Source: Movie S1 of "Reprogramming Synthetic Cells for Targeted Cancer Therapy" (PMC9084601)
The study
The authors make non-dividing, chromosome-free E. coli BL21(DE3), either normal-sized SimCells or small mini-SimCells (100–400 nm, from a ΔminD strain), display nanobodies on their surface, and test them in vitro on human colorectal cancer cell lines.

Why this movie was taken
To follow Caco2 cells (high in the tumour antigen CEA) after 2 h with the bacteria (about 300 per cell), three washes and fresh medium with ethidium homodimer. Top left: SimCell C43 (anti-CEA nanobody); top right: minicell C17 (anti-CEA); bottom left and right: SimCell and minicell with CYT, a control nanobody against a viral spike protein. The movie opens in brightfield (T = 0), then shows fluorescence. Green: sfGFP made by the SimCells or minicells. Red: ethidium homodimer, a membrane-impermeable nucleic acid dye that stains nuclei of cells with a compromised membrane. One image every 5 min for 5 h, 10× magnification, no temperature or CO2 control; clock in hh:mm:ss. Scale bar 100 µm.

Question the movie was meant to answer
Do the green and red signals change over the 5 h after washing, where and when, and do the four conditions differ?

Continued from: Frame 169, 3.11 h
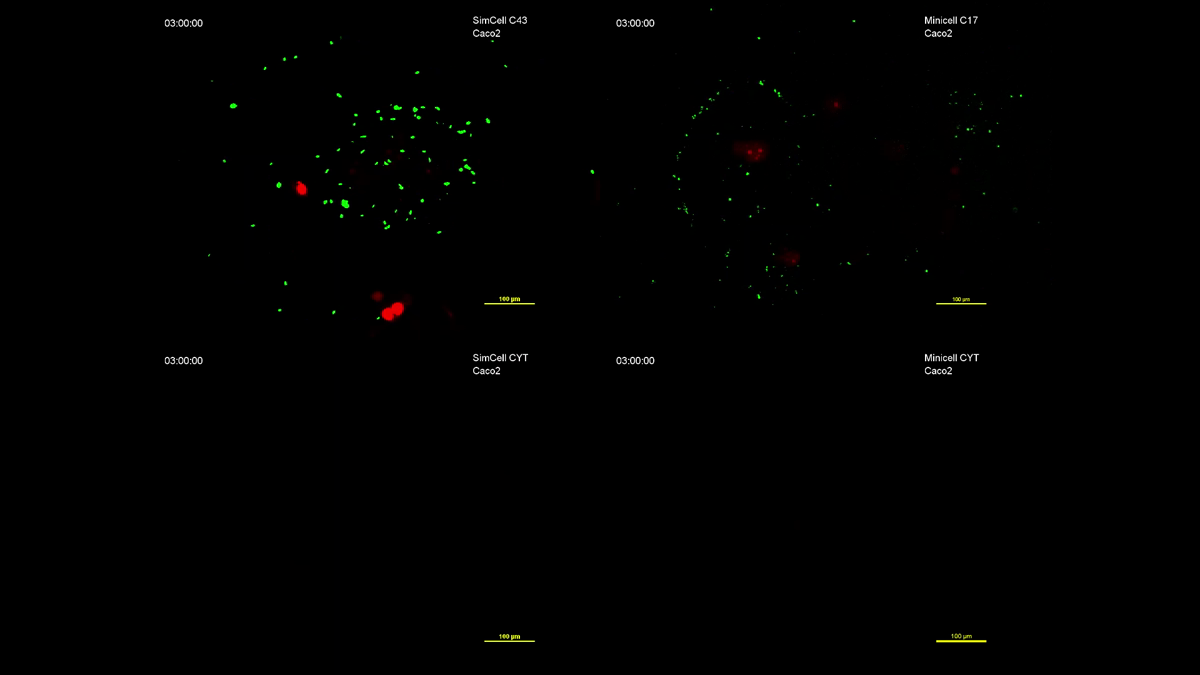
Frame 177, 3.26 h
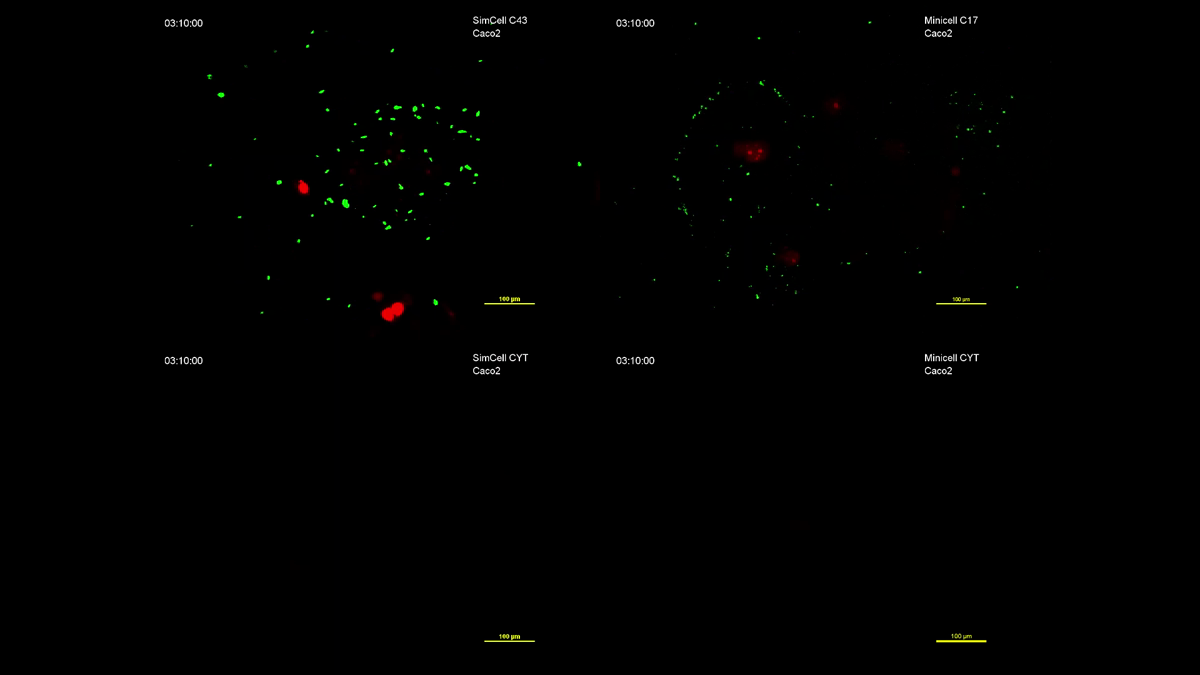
The weak medium current now tests attachment to damaged cells as well as live ones. The C43 SimCell at the bright pair's far edge lets go between 3:00 and 3:05 and moves roughly 60 µm away by 3:10, so its hold was transient. The cluster that left the first dead cell instead stays about 45 µm from that nucleus while free SimCells drift 25–35 µm, perhaps stuck to debris, substrate or an unseen cell edge.

Most rods over the Caco2 island hold. One beside the largest clump leaves, and two rods now lie just outside that margin. At the far margin, two SimCells edge inward without clearly settling.

Several free C17 minicells now drift the same way as C43, so the opposite flow noted earlier did not persist; most island-bound minicells stay.

Ethidium is almost level in the bright C43 pair, but C17's central nuclei and the faint spots within the C43 island each gain about a quarter. The C17 minicell dots are as numerous as before, so slow dye entry explains this better than a focus change. Neither CYT field shows clear signal.

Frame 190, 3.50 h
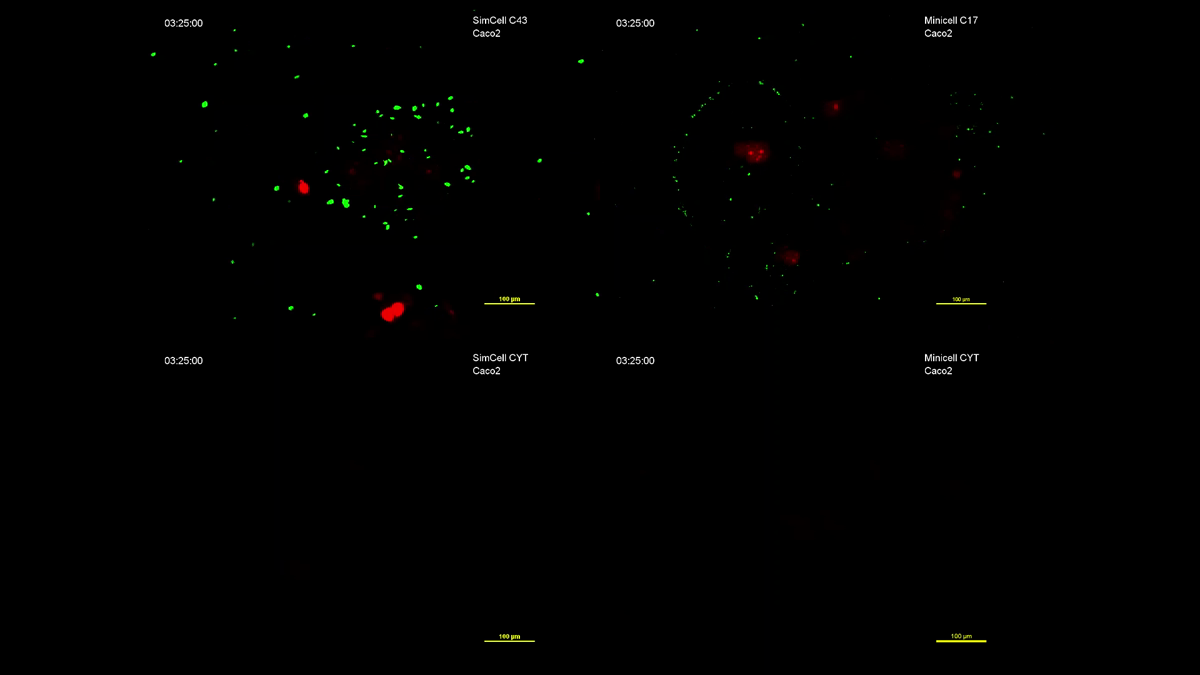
The current around the Caco2 cells strengthens, and the nanobody–CEA grip is holding up against it. Free C43 SimCells drift toward and past the dead-cell side, mostly 40–75 µm in 15 minutes, and others enter from the opposite edge, so flow, not bacterial division, can replenish the free population. Rods over the island's interior and the largest clump stay put. The cluster beyond the first dead cell swings back and forth but remains about 50 µm from its nucleus, suggesting a loose tether.

At the far margin, SimCells continue inward by roughly 20–55 µm, and the elongated clump separates further. Two rods beside the largest clump close into one compact body, which fits bacteria sticking together or reorienting. The SimCell near the bright nuclei passes without stopping.

Most C17 minicells hold, while one free minicell drifts nearly 100 µm in the C43 direction.

Ethidium rises by about a third in C17's central nuclei and by half in the spots within the C43 island, and a compact C17 body nearly doubles. Both CYT fields now show their first faint patches, fixed over granular parts of the islands with no sfGFP, so leakage may be starting there without bacteria.

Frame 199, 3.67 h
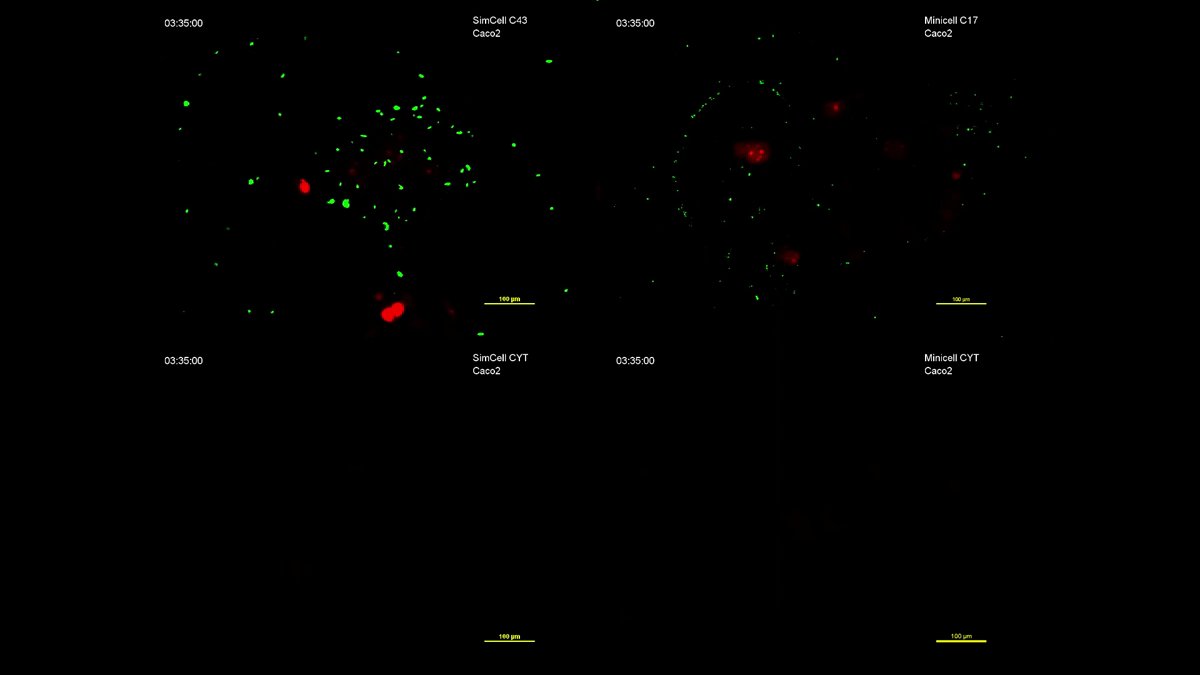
The current now breaks the cluster's loose hold beyond the first dead cell. This C43 cluster moves from about 55 to 105 µm from the stained nucleus in ten minutes, mostly in the second five, with a small SimCell alongside it. The delay followed by faster escape fits a weak tether giving way, so the hold seen earlier was only temporary.

Free SimCells drift roughly 35–85 µm the same way, with more entering from the opposite side. At the margin farthest from the bright nuclei, at least one edge rod shifts by tens of micrometres and another bacterium now lies just outside, while interior rods and the largest clump hold. This again suggests many nanobody–CEA bonds inside and fewer at the edge. A small SimCell passes the bright nuclei without sticking.

Most C17 minicells, including the arc along the island margin, stay put. Ethidium gains about 15% in C17's central nuclei and in the spots within the C43 island, and is level in the bright pair, whose dim neighbour has shrunk to about half its former area. Retained bacteria still do not predict which membranes fail. Both CYT fields lack sfGFP, and their faint patches are unchanged.

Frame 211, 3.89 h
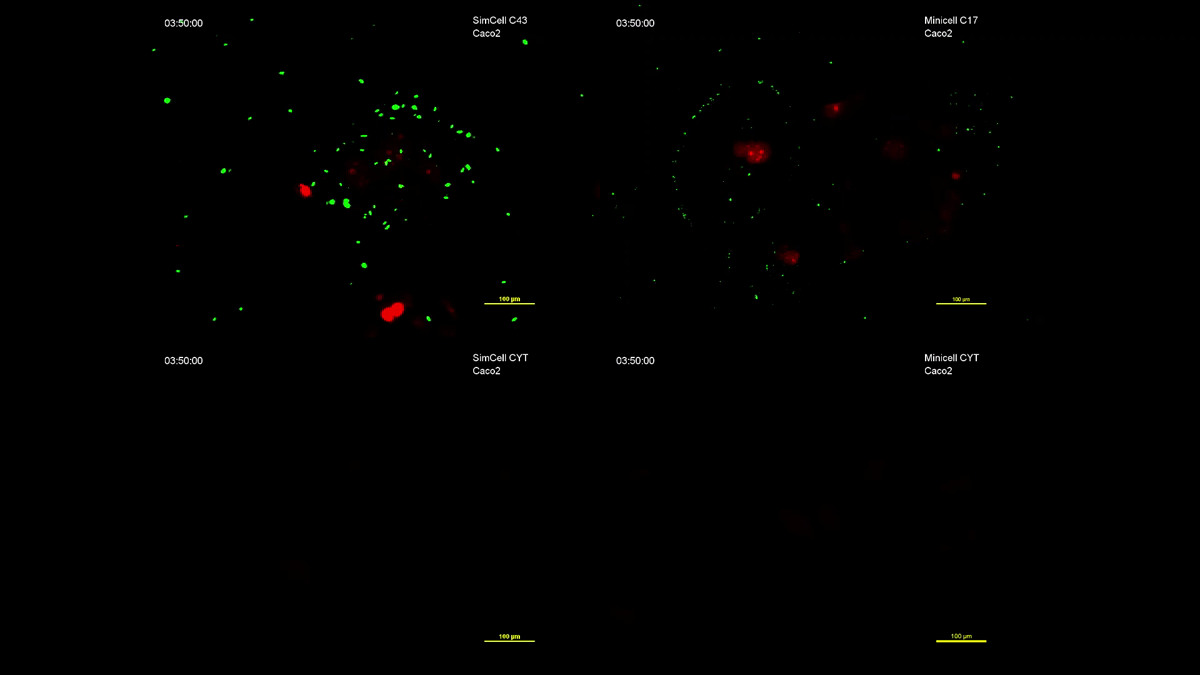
The nanobody–CEA bonds keep sorting C43 SimCells by strength of attachment. Most rods over the island's interior and the largest clump hold, while free bacteria drift roughly 40–120 µm in 15 minutes. The cluster released from beyond the first dead cell now moves with them, from about 105 to 165 µm from that nucleus, so no tether remains; its small companion still travels beside it.

The curved clump on the margin facing the bright nuclei breaks up in the first five minutes, leaving small rods. The drifting fragments probably lost bonds to neighbouring bacteria rather than to CEA. A rod now lies about 20 µm from the first dead nucleus, long after dye entry.

Ethidium is unchanged in the bright C43 pair but rises by more than half in the spots within the C43 island, by about a fifth in C17's central nuclei, and in the weak CYT patches too. Each patch keeps its place while the space around the cells stays dark, so slow dye entry fits better than a rising background, although focus or display could add to a change shared by all four fields. Most C17 minicells hold; neither CYT field shows sfGFP.

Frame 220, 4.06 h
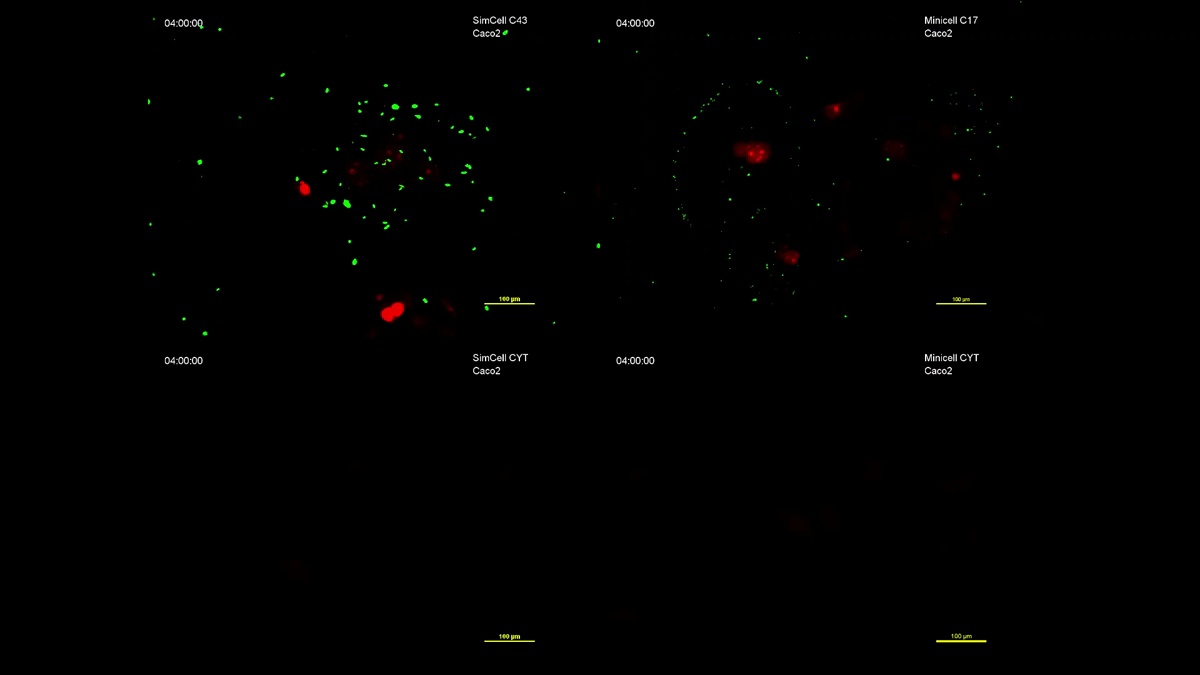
C43 SimCells remain split into two populations, held and drifting. Rods over the Caco2 island's interior and the largest clump hold for ten minutes, while the cluster that left the first dead cell drifts from about 165 to 215 µm from its nucleus, its small companion alongside. At the margin facing away from the bright nuclei, a few rods slide roughly 30–65 µm toward the dead-cell side; they may be losing their few bonds or may never have been firmly bound. Two others reach the margin on the incoming side, where CEA could capture them.

The rod near the first dead nucleus moves past its edge to the outer side, so this was passage, not binding.

Ethidium slows: the C17 central nuclei and the spots within the C43 island gain only about 5%, and no new nucleus stains. Most C17 minicells hold. One faint sfGFP dot crosses the SimCell CYT field at 3:55 and is gone by 4:00: possibly a drifting bacterium, but not retention.

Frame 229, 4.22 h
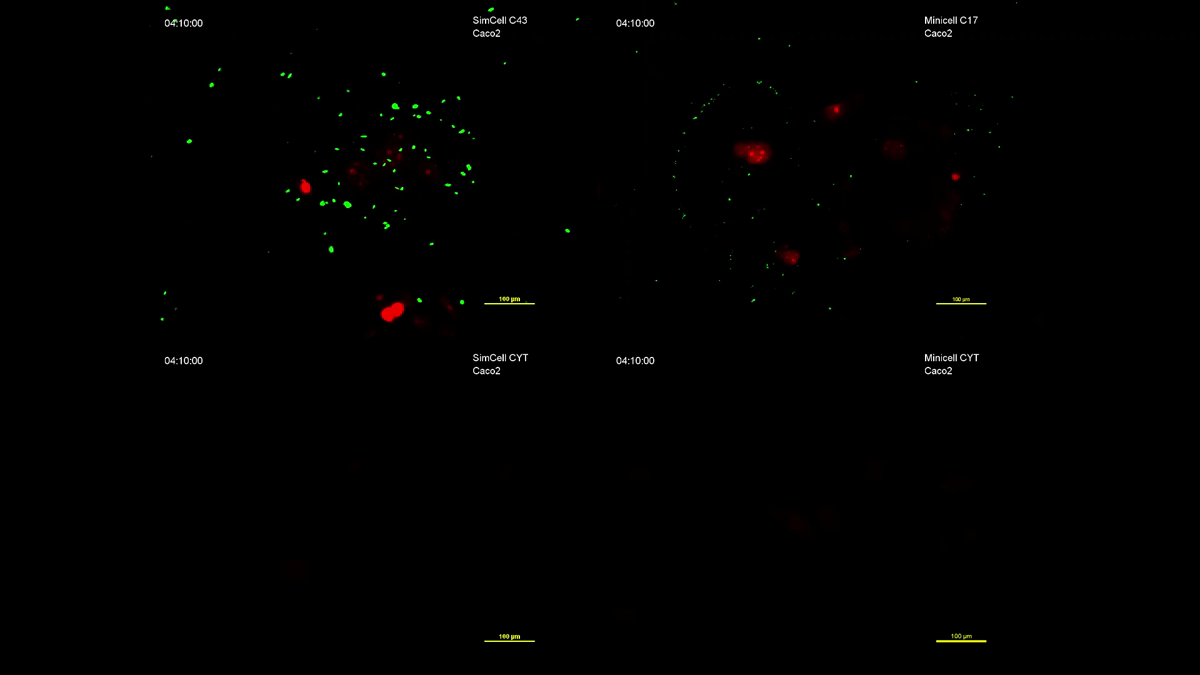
The weak current around the Caco2 cells is turning, while the nanobody–CEA grip holds on the island. Free C43 SimCells still drift toward the dead-cell side, by up to about 80–100 µm in ten minutes, but many now also veer away from the bright nuclei. The cluster that left the first dead cell shows this, going from about 215 to 250 µm from its nucleus. Interior rods and the largest clump stay put, and off the main island one rod also keeps its place as others pass, so it is probably held by an unseen neighbouring cell or the substrate.

A clump and small rod between the island and the bright nuclei slide together by about 50 µm, so they are not firmly anchored. One SimCell touches the first dead cell, then moves past it. Another slows and stops near the bright nuclei, perhaps briefly stuck.

Most C17 minicells hold. Ethidium stays level in the bright C43 pair but rises by roughly 10–25% in the C17 nuclei, the spots within the C43 island and the faint CYT patches, so slow leakage continues in all four fields. Neither CYT field shows sfGFP.

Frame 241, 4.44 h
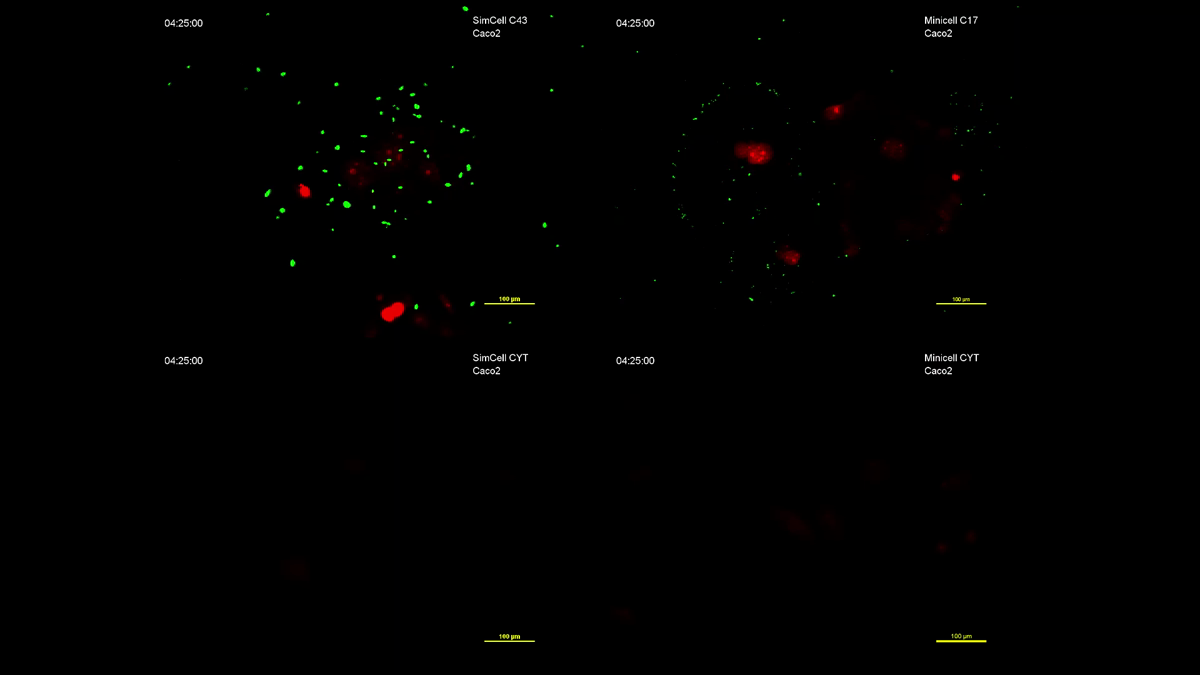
Ethidium now rises clearly in Caco2 cells of every field. The spots beneath the C43 island's SimCells gain about 40% in 15 minutes, so several covered cells are leaking, though far less than the bright pair. The diffuse patches in minicell CYT gain over 70%, two compact spots beside them become distinct, and the main SimCell CYT patch gains about half. No bacteria are retained in the CYT fields, so leakage does not require them; focus could contribute.

The C43 SimCells' hold on the island persists, but clumps keep shedding. Interior rods and the largest clump do not move, while a smaller clump beside it slips past the first dead cell, about 80 µm. At the margin facing away from the bright nuclei, a large clump holds for ten minutes and then shrinks to small rods, probably because bacterium-to-bacterium contacts fail before CEA bonds.

The cluster tracked from the first dead cell reaches about 315 µm away and leaves view. The clump and rod that slid together earlier now separate, so they were probably never attached. One SimCell stays beside the bright nuclei for most of the interval, supporting slow capture or a sheltered pocket. Most C17 minicells hold.

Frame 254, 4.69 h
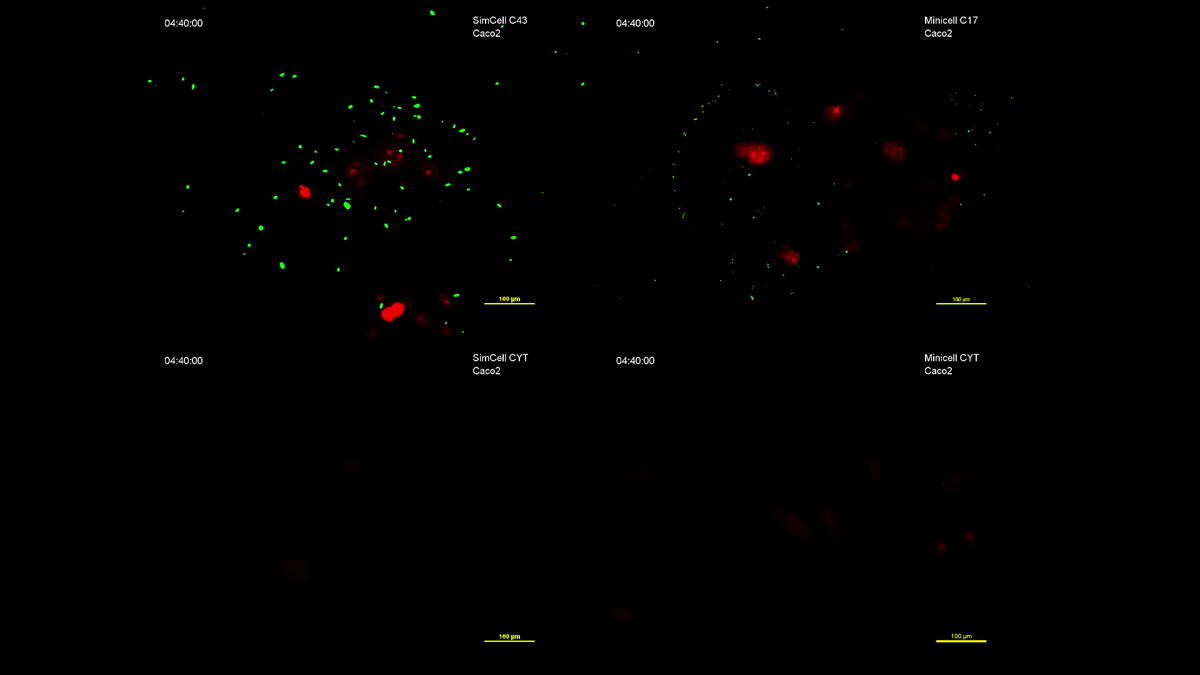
Weak ethidium entry is becoming more credible, including in a control. In minicell CYT, the two compact spots stay in place and gain about 75%, while the diffuse patches rise only slightly. Slow dye entry into two Caco2 nuclei or nuclear fragments explains this better than rising background, though focus could contribute, and no sfGFP lies there. Under the dense C43 SimCells, several dim nuclei stay distinct and gain about 15%, still far below the bright pair. In C17, a nucleus far from the minicell arc gains over 40% while the brightest central ones hardly change, so leakage is spreading to new cells.

The SimCell beside the bright C43 pair stays for ten minutes, then moves about 60 µm across it in five; its capture was at most temporary. The largest clump and interior rods hold, while the elongated clump at the far margin loosens into a row of rods. Free SimCells drift at uneven rates, slowing on the dead-cell side but speeding up on the incoming side. Most C17 minicells hold, and neither CYT field shows sfGFP.

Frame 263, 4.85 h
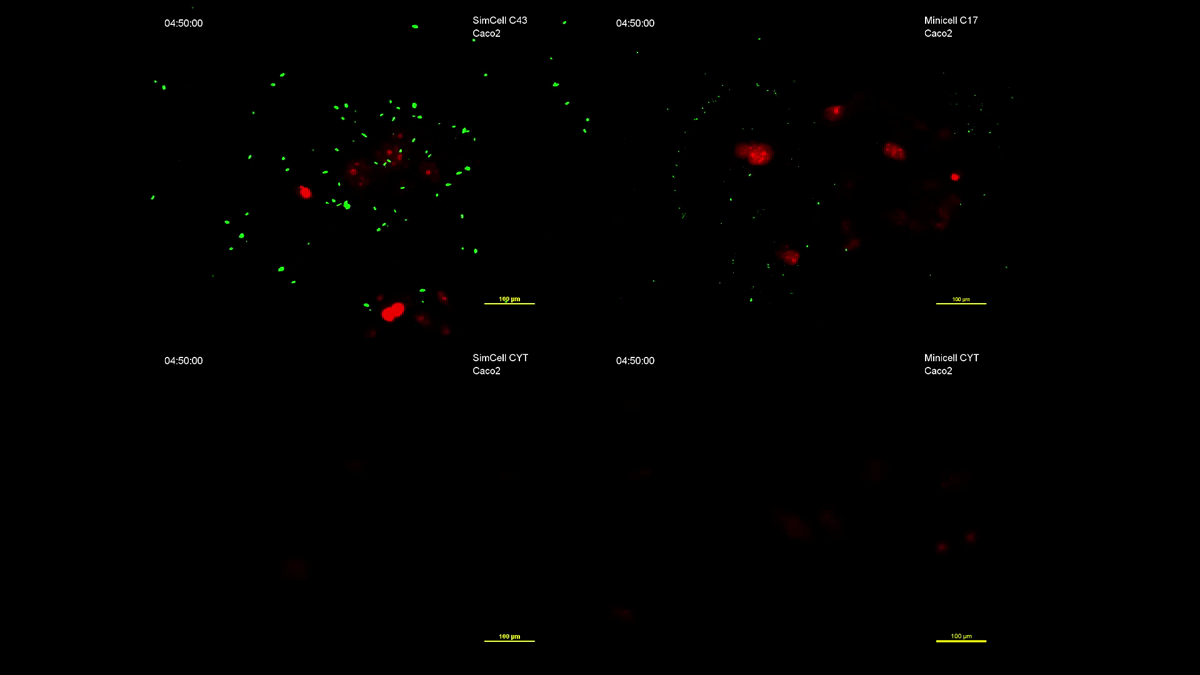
Membrane failure advances fastest in one Caco2 cell while creeping forward in others. In the C17 field, a nucleus far from the minicell arc gains about 45% in ethidium in ten minutes, somewhat more in the first five, with fine bright spots inside it, perhaps nucleoli or dense chromatin. The island's brightest nuclei barely change, so this points to real dye entry more than focus. No sfGFP dots lie over this cell, so a retained minicell need not have triggered it, though unresolved ones can't be excluded. Dimmer nuclei in the thick part of the C17 island and those beneath the C43 SimCells also gain, by roughly 10–25%. The bright C43 pair is level; the compact minicell CYT spots rise slightly. One dim C43 nucleus beside the pair creeps about 8 µm toward the main island.

C43 SimCells in the island's interior and its largest clump hold, while free ones drift roughly 40–95 µm, still slowest on the dead-cell side. A few at the margin facing away from the bright pair slide 25–50 µm. The SimCell crossing the pair moves about 30 µm past it, then pauses. Neither CYT field shows sfGFP.

